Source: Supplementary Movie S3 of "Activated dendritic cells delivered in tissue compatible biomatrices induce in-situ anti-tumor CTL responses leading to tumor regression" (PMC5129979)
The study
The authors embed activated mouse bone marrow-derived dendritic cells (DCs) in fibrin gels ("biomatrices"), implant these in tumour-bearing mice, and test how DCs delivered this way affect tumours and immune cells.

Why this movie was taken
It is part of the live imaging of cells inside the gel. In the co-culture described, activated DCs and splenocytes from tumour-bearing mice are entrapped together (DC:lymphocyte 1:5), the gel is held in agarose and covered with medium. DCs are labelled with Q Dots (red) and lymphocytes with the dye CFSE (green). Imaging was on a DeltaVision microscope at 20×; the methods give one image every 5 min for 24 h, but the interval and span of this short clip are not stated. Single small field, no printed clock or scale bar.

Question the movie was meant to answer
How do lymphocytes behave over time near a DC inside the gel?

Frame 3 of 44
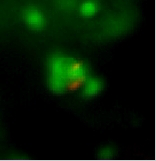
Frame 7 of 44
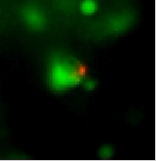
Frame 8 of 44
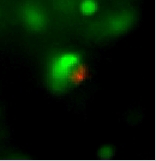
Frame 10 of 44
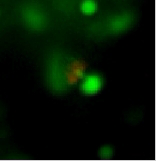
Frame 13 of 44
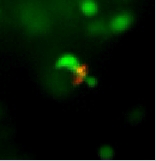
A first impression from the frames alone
The lymphocyte returns to one fixed pocket and takes a shape set by the side it is on. Seen: on each visit to the near flank (about frames 3-5, 10-11, 22-26, 32-40) the CFSE body stops at almost the same spot relative to static neighbours, and is usually round and of similar size. The small remnant in frame 7, the bulb in frame 13 and the shrunken body in frame 43 lie at or very near that spot. The DC's Q Dot patch meanwhile takes many positions and orientations. On the far side the same cell is nearly always a crescent, dome, oval or limb and keeps moving. Known: leukocytes in 3D gels follow pores, and confinement shapes them. Inference: the parking site probably belongs to the matrix (a small blind fibrin pocket joined by a neck to a larger space) more than to the moving DC. The repeated 'tethered scanning' could then be shuttling inside a two-chamber cavity with the DC at its neck. That would change the answer to the movie's question.

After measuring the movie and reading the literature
Lymphocyte near a dendritic cell reuses one spot
In one movie of one lymphocyte beside one dendritic cell in a fibrin gel, the lymphocyte rests as a round body at the same gel-fixed place on four of four stays and changes shape restlessly on the other side in between; whether the gel or the dendritic cell fixes that place was not tested.

What cannot be tested comes first. There is no fibrin image, z-stack, DC membrane label or DC-free gel, so a pocket is inference. The claim covers one lymphocyte-DC pair in one movie.

The observation holds. On four of four stays (20 frames) the lymphocyte rests at one spot, with 0.98 px scatter relative to static neighbours and 3.95 px relative to the Q Dot centroid; the contrast survives every threshold tried. The body is about 18 px wide. Figure 5B identifies the file as Movie S2 at 5 min per frame; two duplicated frames were excluded. In two of three gaps the spot is empty, for about 40 and 25 min; the first gap is not clean. Total dye is continuous across the crossings at frames 21-22, 26-27 and 31-32, which supports one cell from frame 13. Earlier, a second blurred green object prevents that test. At rest the cell is usually round and still; on the far side it is usually a crescent or oval and moves about 10 px per frame, with exceptions both ways. The two areas barely overlap.

The interpretation is only partly supported. The spot does not follow the bright Q Dot patch, but a patch is not a DC. With a lower threshold the red centre scatters only 1.76 px, and a still DC with a narrow preferred contact arc could give the same tightness with p about 0.01. Limbs pass both above and below the patch, so a single neck is not shown. No other movie shows the full pattern: in S3 a lymphocyte away from the Q Dot cells parks and leaves but does not return; in S1 there is no round resting place.

Favouring the gel, the recipe is dense, 2 mg fibrinogen in 50 ul, and Supplementary Figure S5 shows cells in rounded gaps in implanted fibrin, some attributed to digestion by polymorphonuclear cells; that is a different setting. I put a matrix pocket at 0.50 and a DC-fixed site at 0.32.

The paper reports agile movement and long contact and prints the returns without comment in the passages read. Supplementary Figure S4 is one velocity trace and does not match this cell. Confinement of lymphocytes by dense matrix is known (PMC8416057). What is left as new is a measured repeated return to one place beside a DC, n = 1. Labelled fibrin, a DC membrane label and z-stacks would decide between gel and DC.

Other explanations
1. DC-anchored behaviour (0.32): return to a preferred site on a largely unlabelled, stationary DC. For: authors call DCs stationary; Q Dots mark a patch; low-threshold red centre moves only 1.76 px; far disc is 1.7 lymphocyte diameters wide; a +/-20 degree contact arc gives this tightness by chance with p = 0.014. Against: resting point hardly follows the Q Dots; far disc centre is not spared (occupancy 0.44-0.47), weak in widefield.
2. Adhesive anchor or thin tether (0.10). For: remnants in frames 7 and 13. Against: core near background at frames 14-21 and 27-31.
3. Several lymphocytes or z movement (0.05). For: hazy second object in frames 2-11; total green falls steadily through the movie and sharply after frame 38. Against: dye total is continuous across three crossings.
4. Artefact or chance (0.03): static cells move about 1 px; duplicate frames excluded; random far-like positions were never as tight in 20,000 trials, though this null assumes independent positions.

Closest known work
Nearest: PMC5129979 (source, opened). Same movie and printed frames; describes agile movement and long DC contact. New: measured return to one gel-fixed place and two separate occupied areas.
PMC8416057 (opened, passages): cytotoxic T cells in dense collagen are slower and less persistent, with porosity and nuclear deformability limiting. Same idea of matrix confinement; differs: collagen, cell populations, no repeated return to one place reported in the passages read.
PMC6650390 (opened, passages): NK cells in collagen alternate random movement, directed movement and arrest in pores smaller than the cell; no repeated return in passages read.
PMC3319597 (opened, passages): T cells leave lower-fibrinogen fibrin most; egress counts only.
PMC10384826 (opened, passages): killing models in collagen-fibrin gels; no positions.
PMC10672806, PMC6743022: search result only, not opened.

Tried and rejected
Drift correction (1.05 to 0.98 px); threshold choice; duplicated frames; first bottom-cell track caught by the frame border, redone; visible tether; spared centre in the far disc, not found. Looking for a DC outline in weak red gave no clear outline: the weak red follows the green body, consistent with colour bleed or video compression. Supplementary Figure S4 as this cell's track, not supported. Literature searches of titles and abstracts in open papers found no report of this pattern.

